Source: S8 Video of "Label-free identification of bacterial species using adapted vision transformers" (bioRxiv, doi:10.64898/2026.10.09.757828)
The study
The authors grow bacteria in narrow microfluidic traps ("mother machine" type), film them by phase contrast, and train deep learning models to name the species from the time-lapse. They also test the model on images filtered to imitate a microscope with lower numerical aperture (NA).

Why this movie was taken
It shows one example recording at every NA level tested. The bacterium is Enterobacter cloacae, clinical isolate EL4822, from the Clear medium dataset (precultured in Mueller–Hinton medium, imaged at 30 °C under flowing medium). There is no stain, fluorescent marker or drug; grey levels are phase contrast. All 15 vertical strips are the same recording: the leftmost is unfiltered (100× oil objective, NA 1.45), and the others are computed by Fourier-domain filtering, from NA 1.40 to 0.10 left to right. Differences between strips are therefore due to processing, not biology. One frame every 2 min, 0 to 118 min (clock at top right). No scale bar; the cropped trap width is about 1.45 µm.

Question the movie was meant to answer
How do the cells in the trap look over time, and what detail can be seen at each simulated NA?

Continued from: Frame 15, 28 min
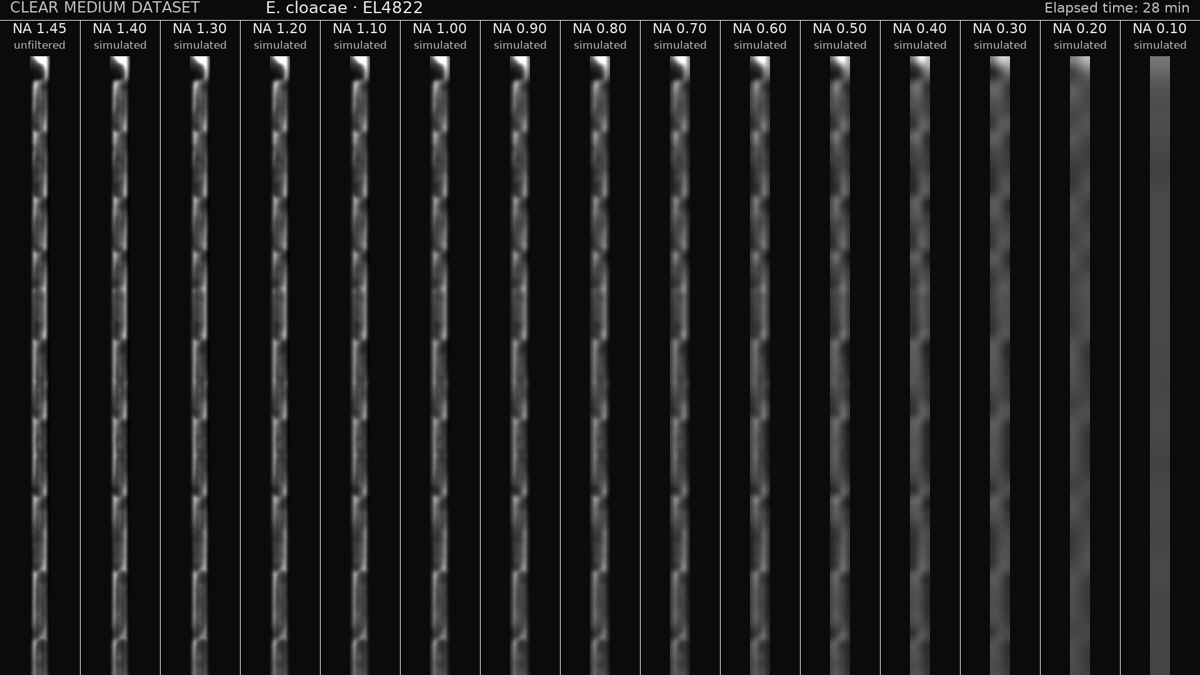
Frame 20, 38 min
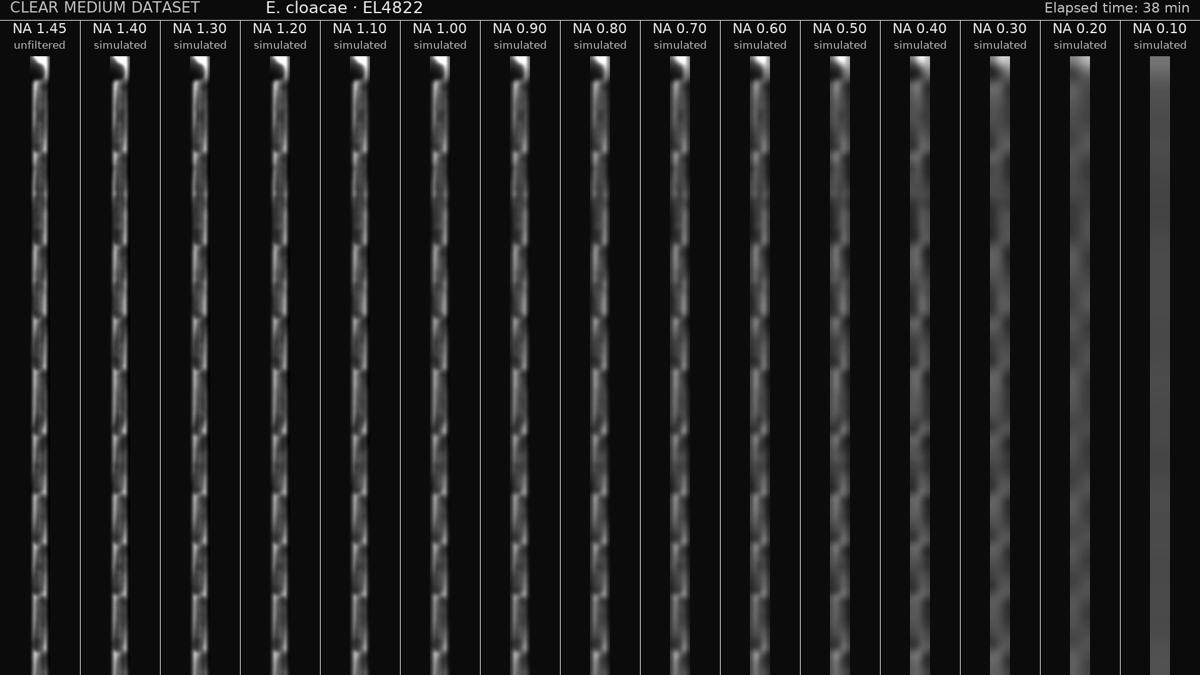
Three neighbours have completed visible separation while the whole file kept growing. The fourth cell's septum gave way to a slanted junction by about 34 min, the sixth's by 36 and the fifth's by 38, so the group is only loosely in step. Marks lasted roughly 8–10 min before separation, while the septal wall was probably being built and split. The three junctions lie at 45–55% of parent length, arguing against a consistent bias in division site.

These parents separated at about 7–8 µm, against 5–6 µm for the first two, and left daughters of 3.7–4.7 µm. Cells may be enlarging as they adapt to fresh medium, as other enterobacteria do in richer conditions, though few divisions were seen.

The first six cells' lineages lengthened by about 37% in 10 min, doubling in roughly 22 min. The second cell, now 6.7 µm, has a straight mid-cell line, probably a septum. Its shorter sister at the closed end, about 5.3 µm, shows none, suggesting that size influences division timing.

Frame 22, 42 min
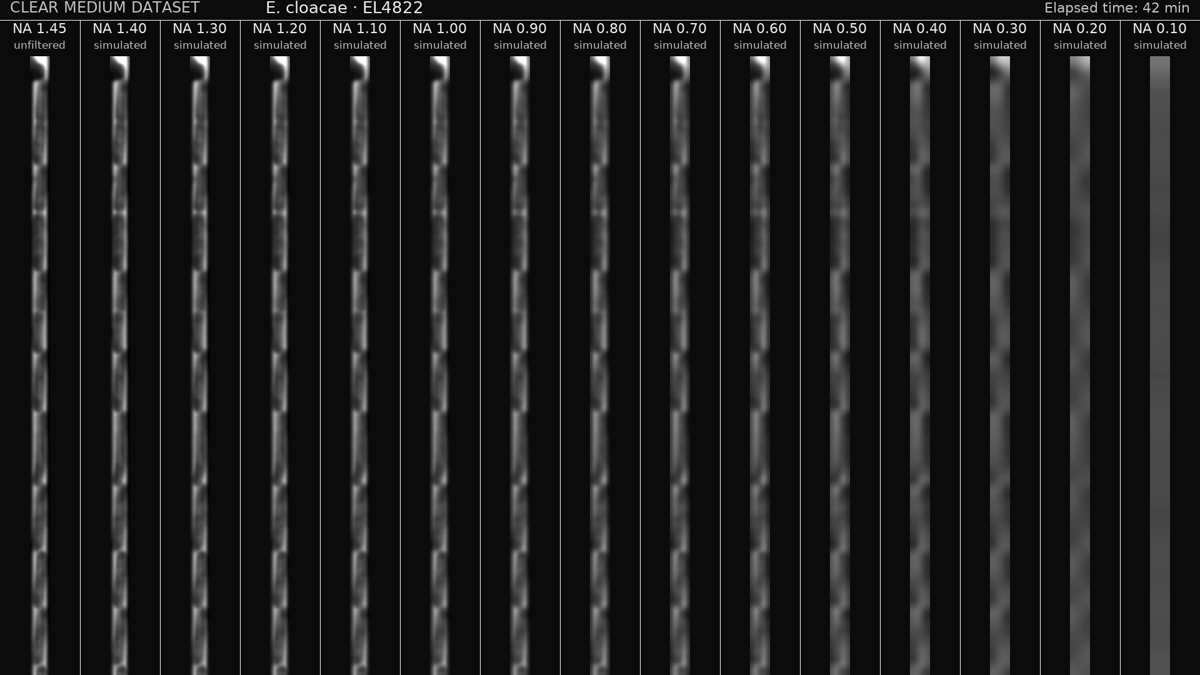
The three cells nearest the closed end are now moving towards division together, while the recently separated daughters beyond them elongate. The second cell is furthest along. Its straight septum line, at about 46% of its length, has sharpened and gained bright edges, so the envelope is probably folding further inward. The halves have not tilted past each other and are probably still joined. Its sister at the closed end now has a faint mid-cell mark at about 6.2 µm. Having lagged behind its longer sister, it fits the idea that size influences timing. The third cell's faint mark has become clearer at about 6 µm, so size alone does not explain the order.

The same eight cells lengthened by about 13–14% in 4 min, doubling in roughly 22 min. The new daughters grew 11–14%, close to the 12–17% of the cells preparing to divide, so this group gives no sign of a lasting post-division pause. Together they pushed the eighth cell's far end about 5 µm towards the exit.

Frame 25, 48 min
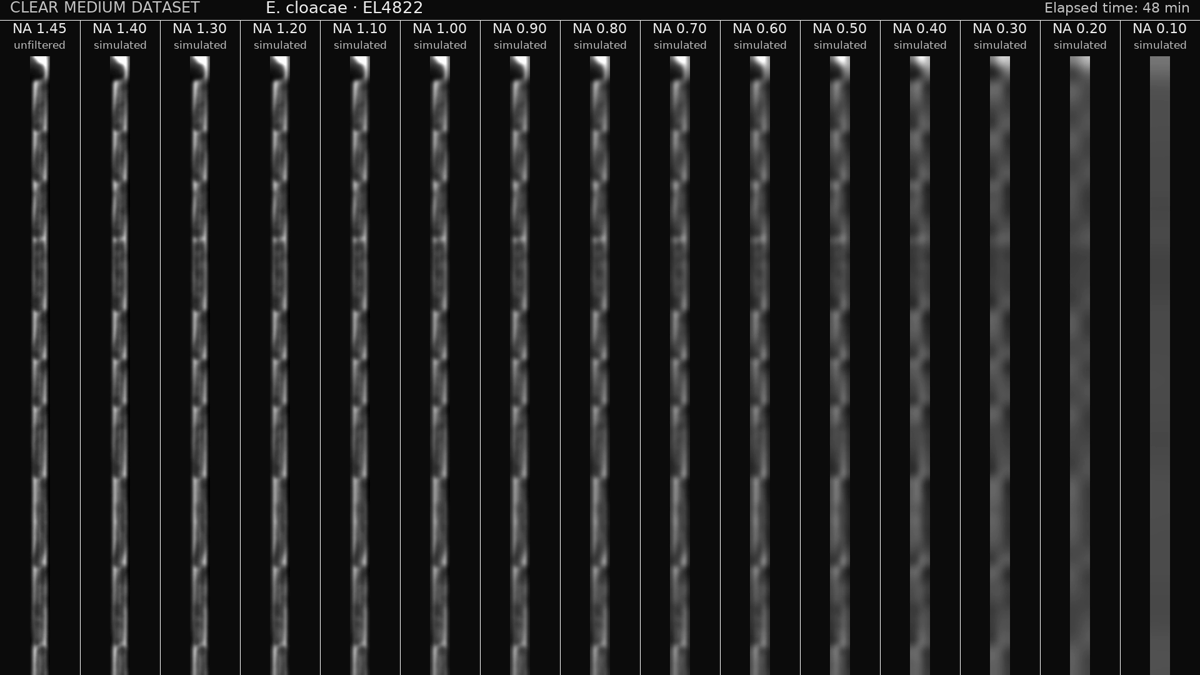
The three cells nearest the closed end have diverged: two have visibly separated, while the second, which looked furthest along at 42 min, has not. The third cell's septum gave way to a slanted junction by 46 min and the first cell's by 48 min, as their new poles probably rounded and tilted past each other. Both split near the middle, at total lengths of about 6.5 and 7.5 µm respectively, leaving daughters of 3.4–3.8 µm by 48 min.

The second cell has reached about 9.6 µm, its line still straight with bright notches on both sides. Either its septum is taking longer to split, or its halves are already sealed but held in line by neighbours. Tilting is therefore a late and imperfect marker of division, and my ranking at 42 min did not predict the order of separation.

From the closed end, the first six cells of 42 min and their daughters lengthened together by about 20%, doubling in roughly 22 min, and pushed the outermost end about 7 µm exitward. Growth thus continued through these divisions.

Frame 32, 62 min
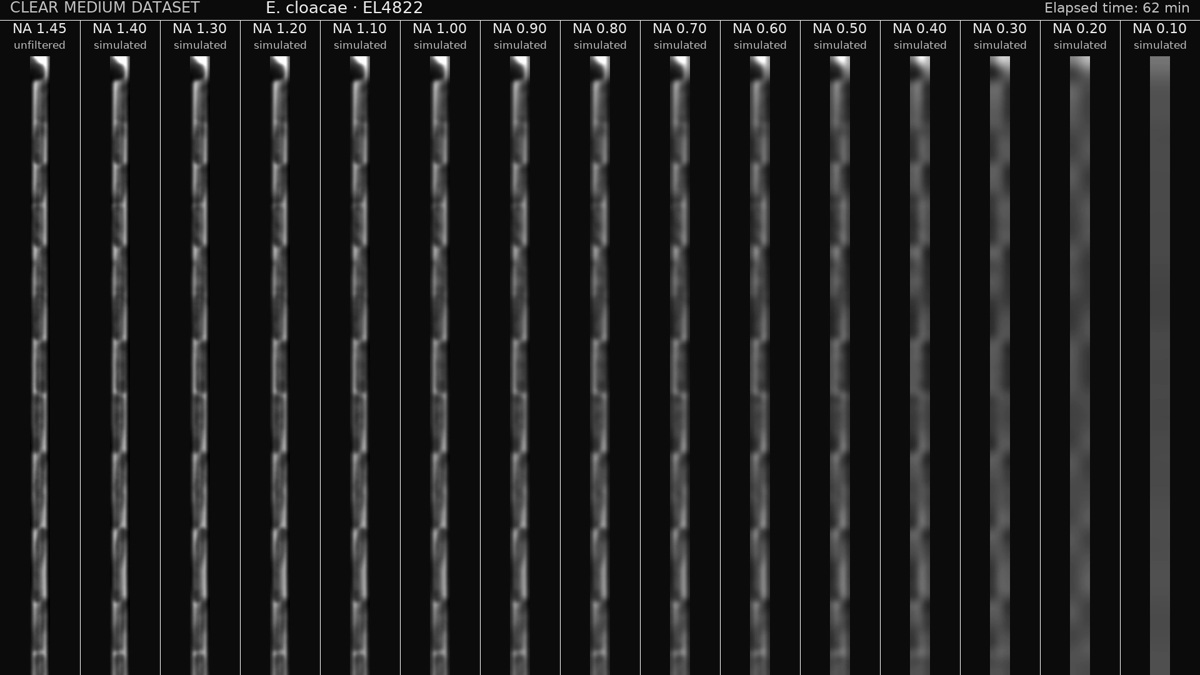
The second cell of 48 min finally separated by 54 min, and its exit-side daughter is already dividing. The parent was still held straight at about 11 µm at 52 min, before its septum became a slanted junction 2 min later. The exit-side half then showed a mid-cell line by 58 min, and at 62 min its two parts, about 4.0 and 4.4 µm, are shifting out of line. Two separations so close together favour one of my 48 min alternatives: the halves had probably sealed or begun their own cycles while neighbours kept them aligned, so tilting lagged behind division.

Farther out, the sister cells born at 34 min are also completing a cycle. The outer one had a straight septum at 54 min and tilted daughters by 56, about 22 min after its birth. The inner one's line was faint at 56 and is still straight at 62, so these sisters differ by at least 6 min.

The two cells nearest the closed end, separated at 48 min, have reached about 6.1–6.2 µm. Both show mid-cell marks, sharper in the second, consistent with septa forming. The third cell's two daughters, at 5.3–5.6 µm, show none clearly.

The closed-end lineages followed lengthened together by about 60% in 14 min, doubling in roughly 21 min, and pushed their outer end about 14–15 µm exitward. That is faster than the 24–25 min of the first 20 min, so growth has sped up.

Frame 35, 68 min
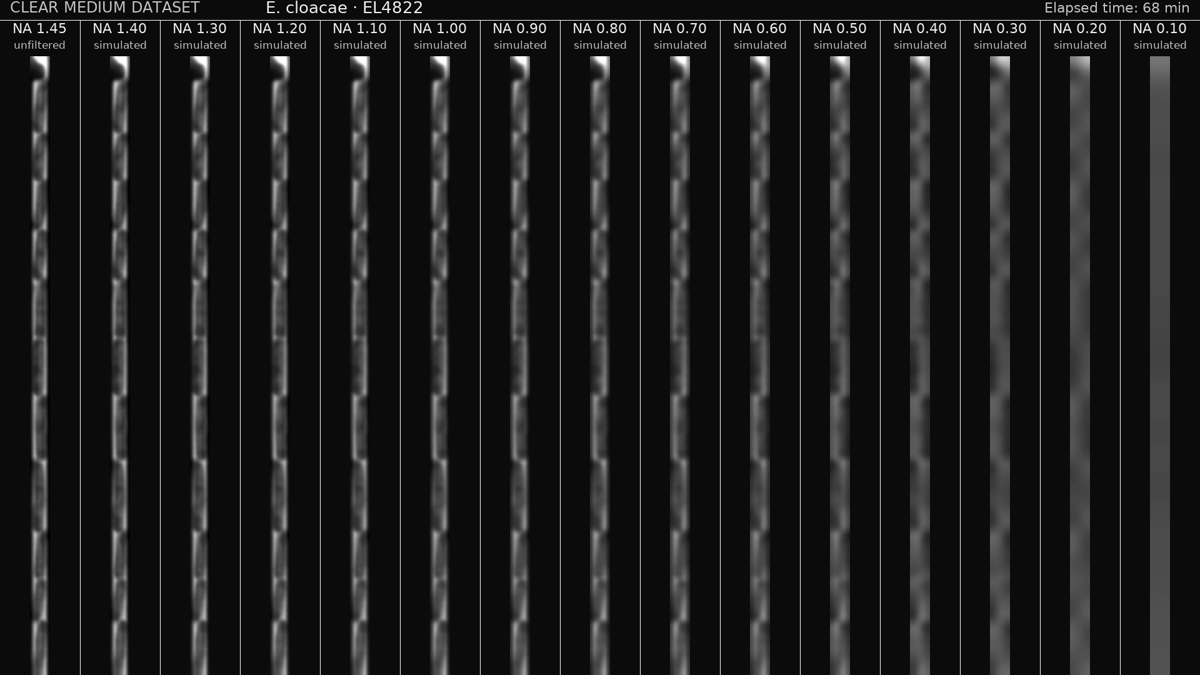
The two sisters nearest the closed end have divided almost together. Their mid-cell lines were still straight at 66 min, and by 68 min both had become slanted junctions between tilted daughters of about 3.5–3.8 µm. They were born at a similar size at 48 min, so each doubled and divided in about 20 min. This lineage's previous cycle took 34 min from smaller newborns, which suggests that the earlier enlargement has levelled off and division now keeps pace with growth.

The next cell, sister of the early divider seen at 62 min, shows a mid-cell line that sharpened from 64 min. It has reached about 8.4 µm, and its halves are still aligned. The early divider's daughters are now clearly separate and show no septa, so sisters can drift apart in timing. The inner daughter of the former third cell, about 6.7 µm, gained a line by 66 min.

The followed lineages lengthened together by about 20%, doubling in roughly 21–22 min. The faster growth seen at 62 min has therefore held through these divisions.

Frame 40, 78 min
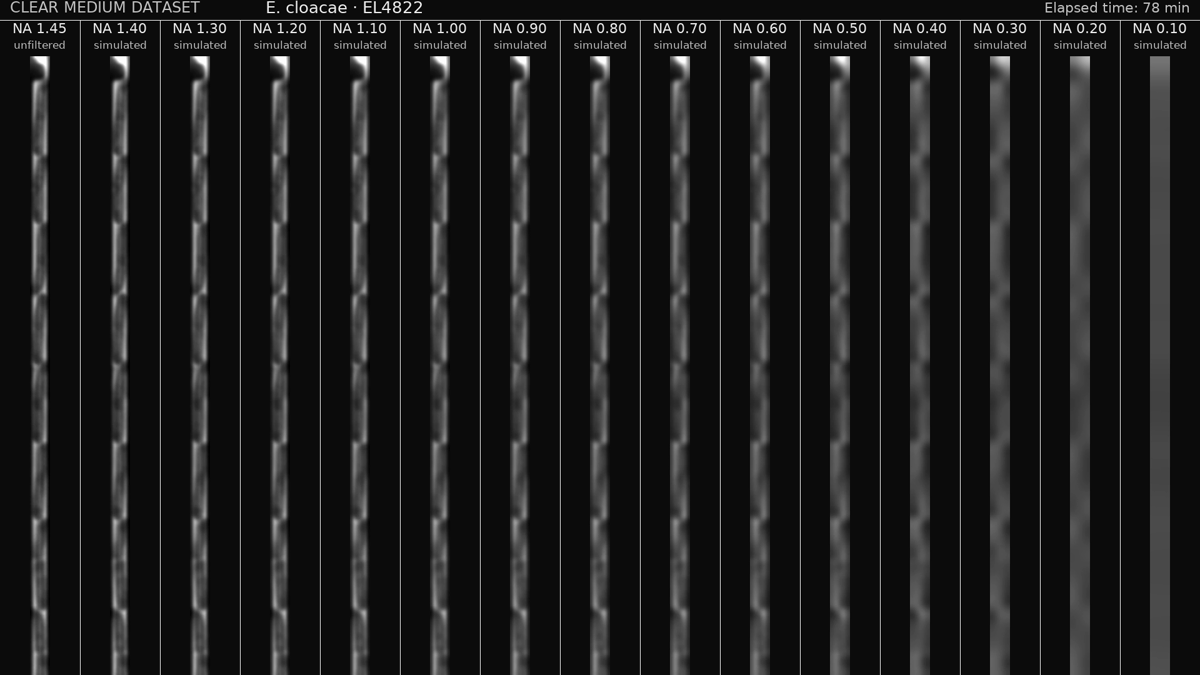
The file has shifted from dividing to elongating near the closed end, while the next septa are probably forming farther out. The aligned cell of 68 min still had a straight septum at 70 min. By 72 min it had become a slanted junction between halves totalling about 9.4 µm, so the envelope had visibly separated and the new poles could tilt. That was about 10 min after its sister, again showing loose timing between relatives. The former third cell's inner daughter also separated by 72 min, shortly before it was pushed out of view.

The four daughters nearest the closed end grew from about 3.5–3.8 to 4.8–5.4 µm without convincing septa. Both of the early divider's daughters, the inner about 6.7 µm long, now have mid-cell marks, probably early septa. Being longer and further past their last separation, they fit division timing that tracks size, age or both.

The first seven cells together lengthened by about 40% in 10 min, doubling in roughly 21 min, so new daughters show no lasting pause. They pushed the seventh cell's far end about 11 µm exitward.

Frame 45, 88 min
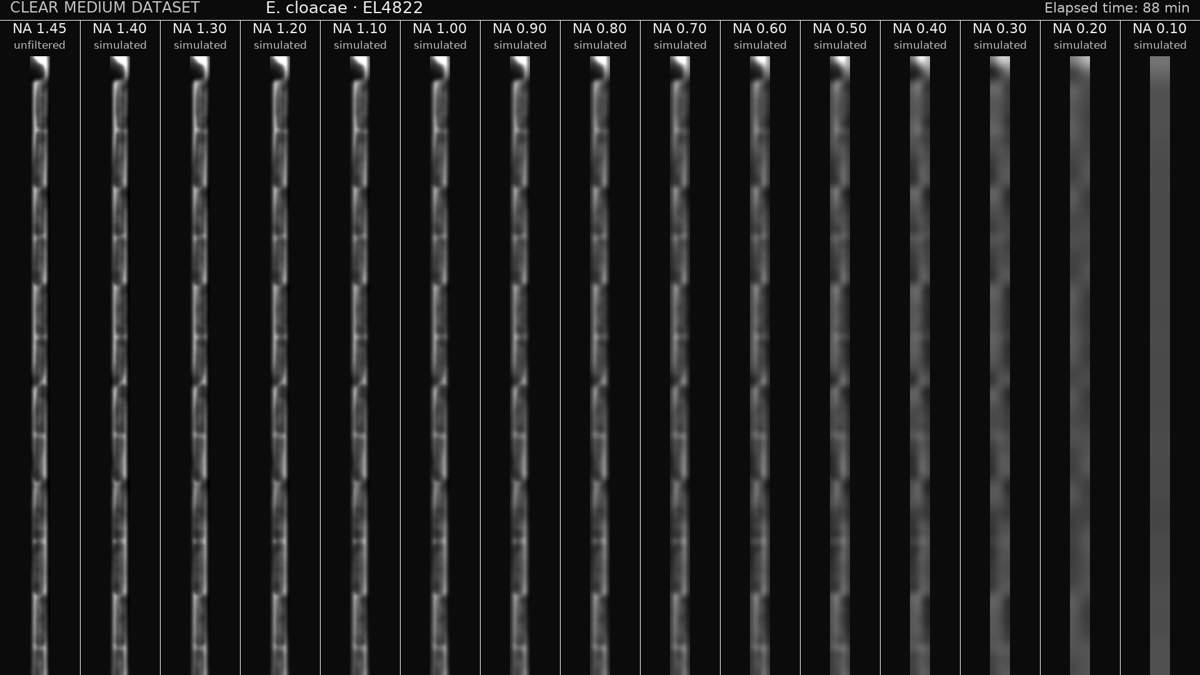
The six cells nearest the closed end have entered division almost together. Mid-cell marks were faint by 84 min, clear by 86 and sharp by 88, so their envelopes are probably constricting as septal wall is built. The five cells measurable end to end are about 7.0–8.1 µm long, with lines at 46–52% of their length. No halves have tilted apart.

The fifth and sixth cells separated visibly only at 72 min, yet they are in step with the first four, which separated at 68. Their parent had probably sealed earlier and been held straight by its neighbours, so tilting overstated the timing drift between sisters that I described at 68 min. The early divider's inner daughter sharpened its septum by 80–82 min before leaving view.

The first five cells together lengthened by about 42%, doubling in roughly 20 min, and pushed the fifth's far end about 11 µm exitward, so growth continued through septation. These thin septa fade near NA 0.4, before the slanted junctions do.

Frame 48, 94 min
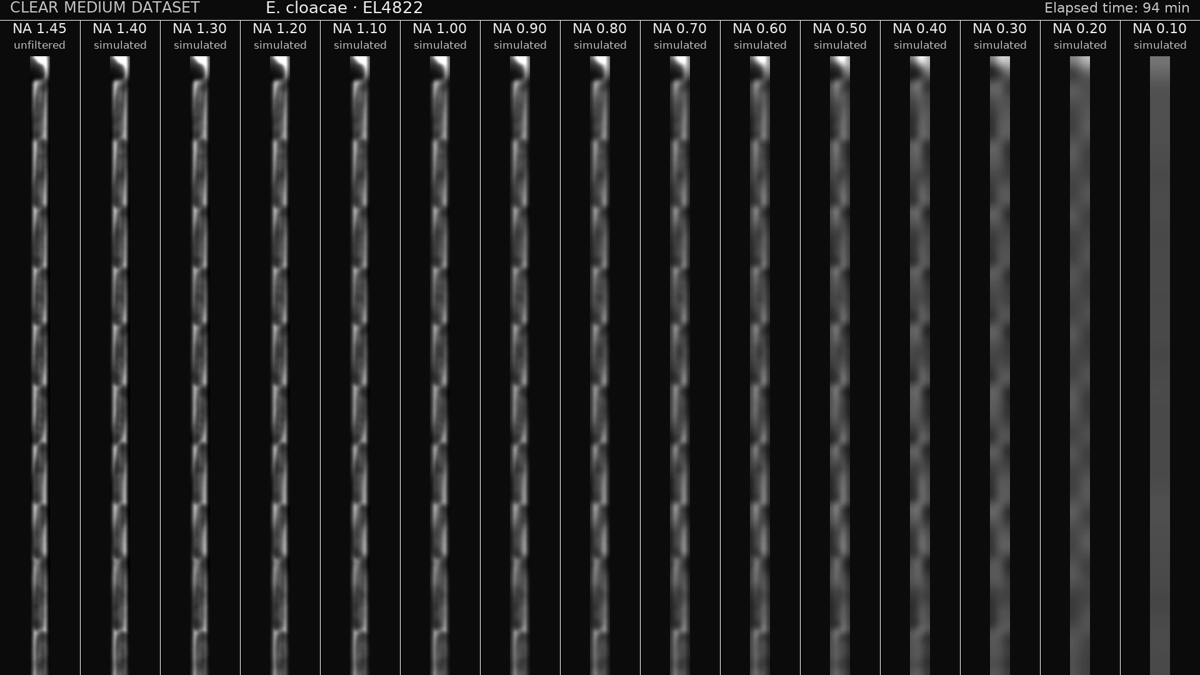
The neighbours nearest the closed end have completed visible separation nearly in step. The fourth cell's septum gave way to a slanted junction by 90 min, and those of the first, second, third and fifth by 92. With marks first seen around 84 min, septation took about 6–8 min before new poles, probably rounding as septal wall split, let the daughters tilt apart. The sixth cell's septum left view before its outcome was visible.

The first four cells last separated at 68 min, so this cycle took 22–24 min. Three of them separated at about 8–9 µm and the fourth at about 7.5 µm, compared with 7–7.6 µm then. My 68 min idea that enlargement had levelled off therefore looks doubtful, although late tilting could exaggerate the difference.

Each of these four lineages lengthened by 18–20%, doubling in roughly 23–24 min. That is slightly slower than last time but near measurement error, so no lasting pause is shown. Together they pushed the fourth lineage's outer end nearly 6 µm exitward. Most daughters are now 4.1–5.2 µm, without convincing new septa.

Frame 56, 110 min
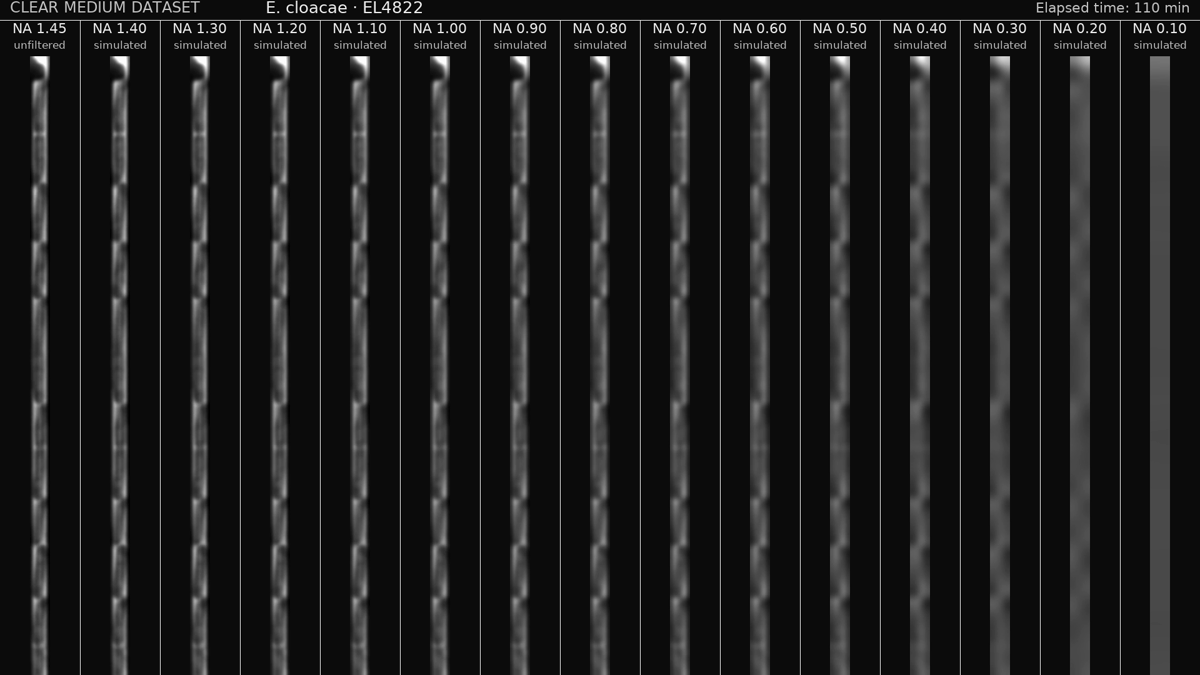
The file has grown through most of another cycle, and its near-synchrony is loosening. The fifth cell from the closed end moved first: its faint mid-cell mark at 100 min sharpened by 104, and by 108 its halves had tilted apart at about 6.8 µm in total. The second cell still had a straight septum line at 108, then became tilted daughters of about 4.1 and 4.4 µm by 110. The first and fourth now have sharp lines, so their envelopes are probably constricting.

The third cell, about 8.0 µm long, has no convincing septum, whereas its shorter sister, the fourth, does. Size therefore does not set the order alone. Variation in when each septum starts may explain the spread, which makes the nearly simultaneous separations around 92 min a temporary alignment.

The first five lineages together lengthened by about 70% in 16 min, doubling in roughly 21 min, and pushed their outer end about 16 µm exitward. The slight slowing suggested at 94 min was probably measurement error.

